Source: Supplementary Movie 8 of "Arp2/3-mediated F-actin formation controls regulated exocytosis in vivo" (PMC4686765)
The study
The authors dissect salivary glands from third-instar Drosophila larvae, keep them alive in culture and film secretion at the level of single granules. The secretory cells are filled with large granules (3-8 µm across) of mucin cargo, which fuse with the apical plasma membrane and release their contents into the gland lumen. The authors ask what the actin cytoskeleton does in this process.

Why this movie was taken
It is part of the basic description of secretion, with no drug and no gene knockdown mentioned. Actively secreting glands express two markers: Lifeact-Ruby (red, left panel), which labels F-actin, and Zip-GFP (green, right panel), which labels non-muscle myosin II. The two panels show the two channels of the same field side by side. The cargo itself is not labelled. Confocal imaging; the printed clock starts at 00:00:00 and reads 00:03:45 in the last usable frame, taken here as h:min:s. Scale bar 5 µm.

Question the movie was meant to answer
Where are F-actin and non-muscle myosin II during the secretion of a granule, and how does the timing of the two signals compare?

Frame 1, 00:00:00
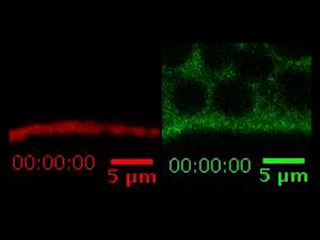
A secretory cell of the larval salivary gland is holding mucin granules just beneath its apical surface, ready to release them into the lumen. The unlabelled granules appear as round voids, about 4 µm across, because they exclude the Zip-GFP that fills the cytoplasm between them. The lumen is the dark space beyond the apical border.

In this gland, hormone-triggered secretion makes a granule fuse with the apical membrane and open a pore through which its viscous cargo must leave. Vesicles this large are not expected to empty efficiently by fusion alone. In other glands with large granules, such as the mammalian salivary acinus, actin and myosin II assemble on the fused granule and help it collapse. The movie tests whether both do so here, and in what order.

At this moment no granule in the plane shows signs of having fused. Lifeact-Ruby marks only the apical cortex, a continuous but uneven band, and no granule carries an F-actin shell. Myosin II is cytoplasmic and enriched in a broader band along the apical side, without a distinct ring around any granule; the signal outlining them is probably just cytoplasm squeezed between them. Two granules lie close to the cortex, but proximity alone does not show that they are docked.

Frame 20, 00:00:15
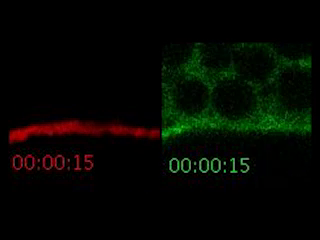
The granules are still waiting. Over these 15 seconds, none of them recruits an F-actin coat or a myosin II ring, and the two nearest the apical cortex keep their round outline and nearly their size, so nothing suggests that either has fused or begun to empty. Zip-GFP stays in the cytoplasm and along the apical side.

Lifeact-Ruby also stays confined to the cortical band, but the band is not quite steady. The stretch facing the larger granule loses about a tenth of its signal while the cortex on the neighbour's side becomes slightly brighter. Dimming of the whole field would not do this, so local turnover or thinning of the cortex is possible, though the change is small.

The absence of any coat is informative: lying within about a micrometre or two of actin-rich cortex is not enough to make a granule acquire actin or myosin. If a coat appears later, it will probably need a further trigger, most simply fusion itself, which would let apical membrane lipids and signalling proteins reach the granule membrane. The movie has not yet tested this. These seconds provide the baseline for judging which of the two proteins arrives first.

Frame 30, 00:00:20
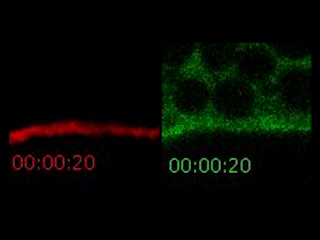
The granules remain unfused as far as this plane shows. Five seconds on, none has gained a Lifeact-Ruby shell or a distinct Zip-GFP rim, and the two next to the apical cortex are still round and undiminished. The small differences in the Zip-GFP between granules are no more than noise or slight jostling of cytoplasm, so they are not evidence of myosin recruitment.

The apical cortex also stays closed and smooth, with no gap in the F-actin band or inward pocket that would suggest a granule opening into the lumen. A fusion pore itself could be too small to see here, and the cargo is unlabelled, so only later actin recruitment or a change in granule shape could reveal fusion. The baseline therefore now extends to 20 seconds, and the order of actin and myosin arrival is still untested.

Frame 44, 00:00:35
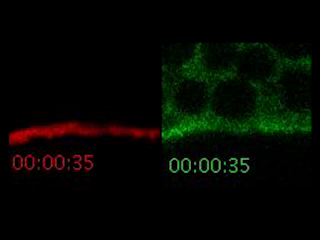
The larger of the two apical granules is beginning to swell or to come more fully into view, while neither granule gains a coat. Between 20 and 35 seconds, mostly from 25 to 30, its profile grows by at least a tenth in area and spreads toward the lumen. The smaller neighbour keeps its size, so drift of the whole field explains the change poorly. In this gland a granule swells and rounds up at the onset of fusion, before any F-actin is seen on it (PMC10501449), so the pore could already be opening; the granule alone tilting or moving through the focal plane is the main alternative.

The apical F-actin facing this granule weakens by a further tenth or so, most on the side away from the neighbour, while the cortex on the neighbour's side does not fade. Earlier work in this gland describes apical F-actin being cleared where a granule fuses (PMC10038153), and a local loss like this fits, although the band remains continuous and no pocket or opening forms.

Neither granule carries a Lifeact-Ruby shell or a distinct Zip-GFP rim. The Zip-GFP patches between the granules and the apical band shift from one time point to the next without building up around either granule, so the order of arrival remains open.

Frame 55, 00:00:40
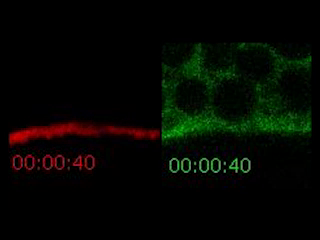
The larger granule reaches closer to the apical membrane but shows no further sign of fusion in these five seconds. Its lower edge sits slightly nearer the lumen than five seconds ago while its deep edge stays in place, and the Zip-GFP layer beneath it has become thinner and dimmer, while myosin stays stronger in the apical band on either side. The simplest reading is that the granule, enlarged since 20 seconds, is displacing the myosin-containing cytoplasm between itself and the membrane. Local loss of myosin from the cortex is another possibility. A shift this small could also be noise, and a single time point cannot establish docking.

F-actin has not responded on the granule: Lifeact-Ruby remains a continuous apical band, with the same faint stretch beside this granule, and neither protein coats any granule. If the approach is real, close contact alone still has not triggered recruitment.

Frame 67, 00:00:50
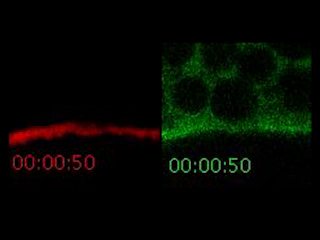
The larger granule has swollen a little more by 50 seconds, and the neighbour has not. Its profile gains under a tenth in area, mostly between 40 and 45 seconds, bulging sideways so that the cytoplasm between the two granules narrows to a thin Zip-GFP line. That line is probably squeezed cytoplasm shared by the two granules, since no myosin ring follows either one around.

Entry of lumenal fluid into a newly fused granule could enlarge it in this way. A small movement through the focal plane is a weaker explanation because the smaller granule right beside it holds its size, but it cannot be excluded for one granule alone. Fusion is therefore possible, not shown.

Beneath the larger granule, Zip-GFP persists as a narrow apical layer, which weakens the earlier idea that cortical myosin was being lost there. Lifeact-Ruby remains confined to the apical cortex and is still slowly weakening opposite this granule, without an inward pocket. Neither protein's arrival can be timed yet.

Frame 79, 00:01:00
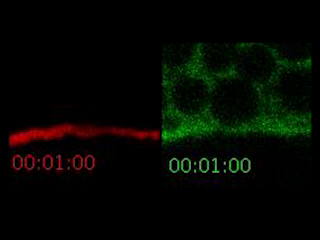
The larger granule keeps swelling toward the lumen, which makes an early, still uncoated fusion more plausible. Between 50 and 60 seconds its profile gains nearly another tenth in area and its lower edge reaches further into the apical Zip-GFP layer, leaving only a thin, dim strip between granule and lumen, while myosin stays thicker on both sides. The deep edge hardly moves, so this is growth in one direction more than a granule sliding down to dock. The neighbour does not grow. A small dark profile, possibly another granule, also becomes clearer in the apical cytoplasm nearby, so some focal change remains possible.

Cortical F-actin facing the granule is about a tenth weaker than at 50 seconds, though still continuous, while the cortex on either side holds its signal. Local clearing of the cortex where a granule meets the membrane would look like this.

Neither granule gains a Lifeact-Ruby shell or a myosin ring, so the order of recruitment remains untested at one minute. In earlier work a lumenal dye entered granules on average 54 s before the F-actin coat appeared, with a wide spread (PMC10038153), so the lack of a coat does not argue against fusion.

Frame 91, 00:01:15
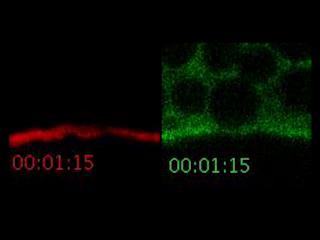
The larger granule now lies against the apical cortex and stays there, and it has swollen by about a further tenth in area over these 15 seconds. Its profile is now nearly half again as large as it was at 20 seconds, while the smaller neighbour has not changed. Lasting contact together with growth of this one granule fits fusion and uptake of lumenal fluid, although no pore is seen and a rise of its widest section into the focal plane could add to the increase. The thin, dim Zip-GFP strip between granule and lumen persists throughout, while thicker myosin-containing cytoplasm remains on both sides.

The F-actin cortex facing this granule is more diffuse, with a particularly weak point near one edge of the granule. The cortex may be locally loosening or being remodelled where the granule presses on it or has fused. A tilted membrane could also blur this stretch, and the weak point is not proof of a pore.

The granule remains round, without a Lifeact-Ruby shell or myosin ring. A Zip-GFP brightening in the cortex beside it at 65 seconds soon fades, so it is not recruitment. The order of arrival remains open.

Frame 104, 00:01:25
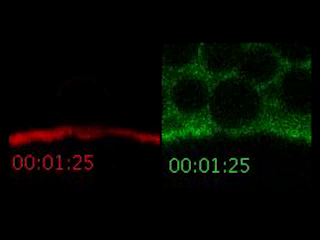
The larger granule is beginning to acquire an F-actin coat, the first recruitment in this movie and the best sign so far that it has fused. At 85 seconds a very faint Lifeact-Ruby arc follows its deep side, away from the lumen, matching the granule's outline in the Zip-GFP channel; none was discernible at 80 seconds. Actin is therefore probably assembling on the granule membrane itself, rather than only spreading inward from the cortex. Fusion could trigger this by letting apical lipids and actin regulators reach that membrane, but the pore is not resolved and its opening cannot be dated.

The granule is also rounder and slightly larger, perhaps swelling after fusion, although neighbouring outlines sharpen too, so focus may contribute. The cortical F-actin facing it remains weak.

Zip-GFP shows no distinct ring, so actin appears first, though cytoplasmic myosin could mask a faint early rim. The smaller neighbour, equally uncoated before, gains no actin, which suggests that the trigger is specific to one granule.

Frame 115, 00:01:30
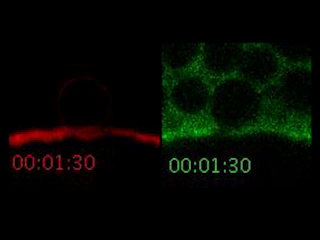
The larger granule is now being wrapped in F-actin, which confirms the recruitment first suspected at 85 seconds and makes fusion much more likely. Within five seconds the faint Lifeact-Ruby arc has extended from the deep side down both flanks, forming a thin, nearly complete shell that fades toward the lumen. In this plane that fits actin assembling over the whole granule surface, probably through nucleators activated there after fusion, better than cortical filaments creeping up from the apical side. However, a companion 3D movie of the same study describes actin reaching the granule directionally, from the plasma membrane, so a brief spread that started out of plane or between time points is not excluded.

The granule keeps its size and round outline, so coating precedes any visible squeezing. Beneath it, the Zip-GFP layer is fainter, with a dim gap near one edge of the contact; this could be where granule and lumen connect, but no pore is resolved.

Zip-GFP still forms no distinct ring where F-actin already does. It is slightly brighter than before along the deep and neighbour-facing sides, close to the limit of noise, so myosin could be starting to arrive within five seconds of the first visible actin. Neighbouring granules remain uncoated.

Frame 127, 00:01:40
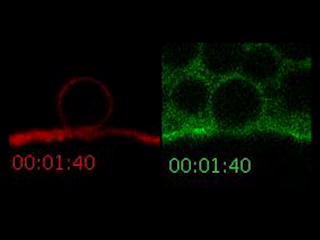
The fused-looking granule is thickening its F-actin coat and is now starting to recruit myosin II. Lifeact-Ruby brightens around the whole shell at 95 seconds and again at 100, and both flanks now run into the apical cortex, giving the granule an omega-like profile. Actin is therefore still accumulating on the granule membrane, and the junction with the cortex fits a granule whose membrane has become continuous with the apical surface, although the pore itself is unresolved.

Zip-GFP now forms a thin, patchy rim along the deep side and the neighbour-facing flank, already brighter than before coating at 95 seconds and clearest at 100, on the same sides where the F-actin coat is stronger. Myosin therefore trails the first visible actin by only about 5 to 10 seconds here. F-actin appears against an almost black background, whereas early myosin must rise above cytoplasmic Zip-GFP, so the true lag could be shorter still.

The granule stays round and full-sized, so contraction has not visibly begun. The Zip-GFP gap beneath it at 90 seconds is less distinct now, making it weak evidence for a pore.

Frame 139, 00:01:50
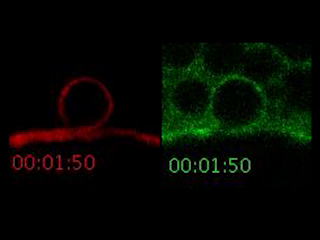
The fused-looking granule is now recruiting myosin II onto its F-actin coat. Zip-GFP sharpens along the deep side and the flank facing the smaller neighbour at 105 seconds, and by 110 seconds it lines most of the deep side and both flanks, with a bright focus on the far flank. This rim is now brighter than the cytoplasm beside it, so squeezed cytoplasm no longer explains it well. Counting from the first rise at 95 seconds, myosin trails visible actin by about 10 seconds, and its ring becomes unmistakable about 25 seconds after actin.

The Lifeact-Ruby shell also brightens, so actin is still assembling while myosin arrives. Apart from that focus, both coats are stronger toward the neighbour than on the far flank, so myosin is loading broadly where actin has built up first. Shared upstream activation could do the same: in this gland active Rho1 is thought to switch on both the formin that nucleates actin and the kinase that activates myosin (PMC10501449).

The granule stays round and close to full size, so recruitment precedes clear contraction. Its neighbours remain uncoated.

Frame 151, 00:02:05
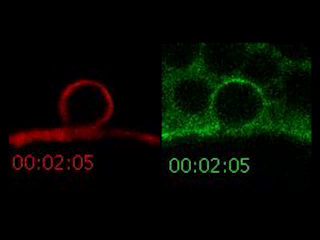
The coated granule is starting to contract, as F-actin and myosin II both keep building up on its membrane. Its deep side begins to move toward the lumen between 110 and 115 seconds and advances steadily, by about 0.1 µm in every five seconds, so that the granule loses about 6% of its height and its top flattens slightly. Both the Lifeact-Ruby and the Zip-GFP outlines show this, while the width barely changes and the smaller neighbour stays in place, so drift explains it poorly. Myosin pulling on the actin shell could be the cause: the movement starts about 15 to 20 seconds after Zip-GFP first rises on the granule, though timing alone does not show that myosin drives it.

The Lifeact-Ruby shell thickens and brightens along both flanks and the deep side. Zip-GFP forms an almost continuous arc, now strongest on the deep side, which is also the side that moves.

At 120 seconds a dim Zip-GFP gap reappears at one edge of the granule-lumen contact, where the cortical F-actin drops sharply. Its recurrence makes it a better candidate for the neck, though no pore is resolved.

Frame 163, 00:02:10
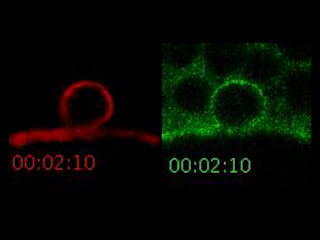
The coated granule keeps contracting, slowly. Its deep side moves a further few per cent toward the lumen, in both the Lifeact-Ruby and the Zip-GFP outlines, at the same pace as before, and the flank facing the smaller neighbour now draws in slightly as well. Continued movement in the same direction strengthens the reading of early actomyosin contraction. However, the neighbour's outline has blurred, so a small focus shift may contribute, and most of the cargo is probably still inside.

Myosin II does not clearly increase in these five seconds. Its arc becomes more beaded, with foci over the deep side and both flanks, but it remains brightest on the deep side. The F-actin shell remains bright and joined to the cortex, with no sign of disassembly, so both proteins are present together as the granule deforms.

The Zip-GFP gap beneath the granule has largely filled again, which makes it an unreliable marker of the neck; the pore is still unresolved.

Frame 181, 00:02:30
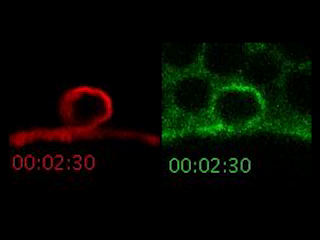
The granule is now clearly contracting, and myosin II is building up further on the side that moves. Over 20 seconds its deep side travels steadily toward the lumen, shortening the granule by about a tenth, while its width barely changes and the smaller neighbour holds its place and size. Focal drift is therefore an unlikely cause. The round profile becomes flattened, probably because actomyosin tension pushes the cargo toward the lumen, although bulging out of the plane cannot be excluded and the unlabelled cargo is not seen leaving.

Zip-GFP thickens into a bright arc over the deep side and far flank by 150 seconds, extending the deep-side bias already present. The Lifeact-Ruby shell also brightens, most intensely on those same two sides, and thickens inward as a broad, dimmer band on the flank facing the neighbour, where a tilted membrane could exaggerate its width. Actin is thus not disassembling as contraction proceeds; filaments are probably still being added or compacted as the membrane area shrinks. The pore remains unresolved.

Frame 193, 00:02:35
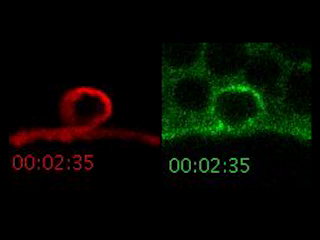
The granule continues to contract, but its deep side slows while its actomyosin coat closes in on the contents. In these five seconds the deep side advances by less than half of its previous step, and both flanks draw in a little. The Lifeact-Ruby shell thickens inward, so the space inside it shrinks more than its outer outline does. Its inner edge also becomes angular, perhaps because membrane is buckling or folding as its area is compressed, although a tilted membrane entering the optical section could look similar. Folding would fit what is known in this gland, where the granule membrane is crumpled by actomyosin rather than absorbed into the apical surface (PMC10501449).

Myosin II stays concentrated on the deep arc. Two Zip-GFP foci now stand out near the base, one on each side of the granule-lumen contact; the one nearer the small neighbour replaces a broader apical patch. They could mark the two sides of the neck, but one time point cannot separate this from fluctuation, and no pore is resolved. Neither protein is leaving the granule.

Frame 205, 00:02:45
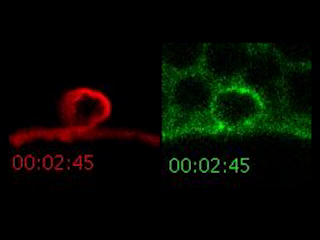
The granule is still contracting slowly, and its coat closes in faster from the inside than its outer outline shrinks. The deep side moves slightly further toward the lumen, and the flank away from the small neighbour straightens as it slants down to the cortex, so the profile tapers toward its base. The angular inner edge of the Lifeact-Ruby shell persists, with a blunt inward point on the deep side, which makes membrane folding under compression more likely than a momentary fluctuation.

The actin-free space is now clearly narrower than the void outlined by Zip-GFP. Myosin II therefore probably lies toward the outer, cytoplasmic face of a thick actin layer, although differences in focus between the channels could exaggerate this.

Both basal Zip-GFP foci remain throughout these 10 seconds, so they are better candidates for the sides of the neck than at 155 seconds, though no pore is resolved. Neither actin nor myosin is visibly leaving, and the neighbour stays uncoated.

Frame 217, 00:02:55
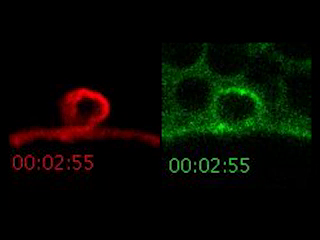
The granule is still being squeezed, now mostly from its sides. The flank away from the small neighbour draws in slightly in both Lifeact-Ruby and Zip-GFP, while the deep side barely advances. The actin-free space inside shrinks again and becomes rounder as the blunt inward point on the deep side softens, so any membrane fold there has either flattened or been filled by thickening actin. Contraction is slow and continuous rather than a sudden collapse, as expected if actomyosin is working against viscous cargo leaving through a narrow outlet, although no cargo or pore is seen.

Myosin II remains on the deep arc and keeps its level on the flank facing the neighbour, where the rim looks softer at 175 seconds because the whole Zip-GFP image softens. The F-actin coat is still gaining signal overall, so neither protein is being lost. The basal focus farther from the neighbour fades into a diffuse patch, which weakens my reading of the paired foci as the sides of the neck.

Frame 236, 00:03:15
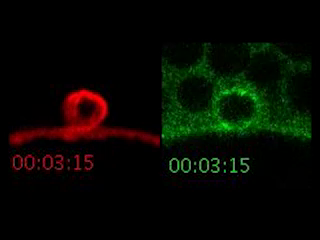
The granule goes on contracting slowly, drawing in about equally from both flanks while its deep side moves only slightly toward the lumen. Over 20 seconds the Lifeact-Ruby shell narrows by nearly a tenth, and the small neighbour keeps its size. Deeper granule profiles become clearer, so a little focal drift may contribute. The actin-free space inside narrows as well, and the coat's total F-actin signal stops rising after about 180 seconds, so assembly may have come into balance with loss while the shell is still being tightened.

Myosin II now surrounds more of the granule. From 190 seconds, Zip-GFP sharpens along the neighbour-facing flank and the base, making a patchy but nearly complete ring; the deep arc becomes less dominant and more diffuse by 195 seconds. A more encircling ring fits the sideways squeezing, though blurring could also even out the arc.

Basal Zip-GFP foci reappear on both sides, but F-actin still runs beneath the granule and no pore is resolved. Neither protein is clearly leaving.

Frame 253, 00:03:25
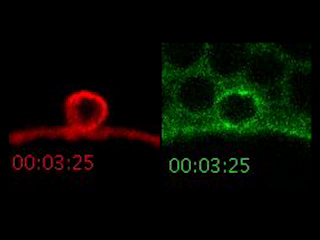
The granule keeps narrowing slightly, but its coat is no longer closing in on the space inside. Over these 10 seconds the Lifeact-Ruby shell draws in a little on the neighbour-facing flank and the deep side. Its inner edge retreats, so the actin-free space becomes wider and rounder and the broad band on that flank thins. Part of the coat may be compacting or starting to lose actin from its inner side, but a tilted wall moving through focus would look much the same. The outer shell remains bright, so this is not general disassembly.

At 205 seconds Zip-GFP is again strongest on the deep side and far flank, while the neighbour-facing rim weakens. The more even ring at 195 to 200 seconds was therefore transient, which weakens my link between encircling myosin and sideways squeezing.

A shallow notch appears in the lumenal face of the F-actin cortex beneath the granule at 205 seconds. It could mark the granule's outlet, but F-actin still spans the base and no pore is resolved.

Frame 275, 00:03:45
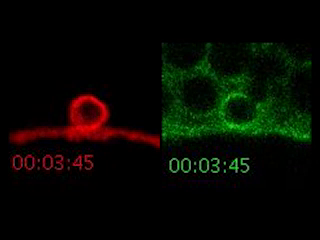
The granule contracts more visibly, mainly in the last ten seconds, but has not collapsed. Its deep side moves toward the lumen by about a tenth of the granule's height and the neighbour-facing flank draws in, while Zip-GFP-containing cytoplasm fills the vacated space behind it. The smaller neighbour shifts slightly toward that space and blurs, so focus may add to the change.

By 225 seconds the deep part of the far flank flattens and meets the side at a corner, probably where the shell buckles or pulls unevenly. Zip-GFP is strongest on the deep and neighbour-facing sides, and separates into a patch outside the far flank, so myosin remains but its distribution keeps changing. The F-actin wall is still bright and continuous, but its total signal falls by nearly a fifth over these 20 seconds. A shell that was only being compacted should brighten as it shrinks, so some actin is probably being disassembled while contraction continues, unless the granule is leaving the focal plane. Other secretory cells, such as lung type II cells, need cofilin-driven actin loss to finish contracting the coat (PMC4359923).

The lumenal notch has faded, so it was not a reliable outlet. At the end, visible actin has preceded visible myosin by roughly 5 to 10 seconds, both persist during contraction, and complete emptying is not seen.

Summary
A mucin granule at the apical surface swelled, became wrapped in F-actin and myosin II, and was squeezed toward the lumen. From about 25 to 80 s its profile grew by nearly half in area while its neighbour stayed the same, and the cortical F-actin facing it lost about a third of its signal from the start to 80 s. Swelling and rounding mark the onset of fusion in this gland (PMC10501449), so it probably fused well before it was coated, although no pore was resolved. Until 80 s neither protein coated any granule. A faint Lifeact-Ruby arc appeared at 85 s, was nearly a complete shell by 90 s and later joined the cortex. Zip-GFP rose on the granule by 95 s and formed a distinct ring by 110 s. The deep side began moving lumenward at 110–115 s, fastest until about 150 s, then slowly, then faster again after 215 s. Between 100 and 225 s the shell fell from about 7.0 to 4.7 µm wide and from 6.6 to 4.3 µm high. Its section area fell by more than half, so substantial cargo release is likely but unseen. The uncoated neighbour kept its size and shifted toward the vacated space.

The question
F-actin lies in the apical cortex throughout and is the first to become visible on the granule. Myosin II starts in the cytoplasm and apical band, then collects around the actin-coated granule. Actin is visible at 85 s and myosin rises by 95 s, a lag of about 5–10 s; the myosin ring is unmistakable only at 110 s. Scaled to their own plateaus, the two signals rise almost together, reaching half at about 130 s. The movie answers location clearly, but order only weakly: F-actin appears on a black background, cytoplasmic Zip-GFP hides early myosin, and time points are 5 s apart. Across many granules other work found Zip 22 ± 32 s after F-actin (PMC10038153), so this granule fits within that wide spread. Both proteins remain during contraction, with F-actin falling by about a quarter after 190 s. Fusion and the end of emptying are not seen, and one granule cannot show that myosin drives the squeezing.

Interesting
First, the granule shortened faster than it narrowed. By 155 s its height had dropped by about a fifth but its width by only a tenth, while actin and myosin were both brightest on the deep side; narrowing then took over. Tension may start opposite the outlet. I am moderately sure of the shape sequence, less of its cause. Fast volumetric imaging, with myosin inhibition after coating, would test it.

Second, the swelling began about 55 s before F-actin was visible. That is close to the 54 ± 44 s by which a lumenal dye entered granules before the coat elsewhere (PMC10038153). Confidence that this is fusion is moderate: the neighbour did not change and the granule's edge did not sharpen, but the growth exceeds the 27% in area published for one swelling granule, so its widest section may also have moved into focus. A membrane marker, a lumenal dye and z-stacks would date pore opening.

Third, myosin may not simply follow actin. Here the two share much the same pattern, neighbour-facing side early and deep side later. Yet in the study's latrunculin movie Zip-GFP builds patchy rings on enlarged granules over minutes, with no rise in Lifeact. Shared activation by Rho1 would explain both (PMC10501449). Confidence is low to moderate, because residual actin below detection is possible and other work finds F-actin essential for myosin localization (PMC10501449); a Rho-activity sensor and Rho-kinase inhibition would test it.

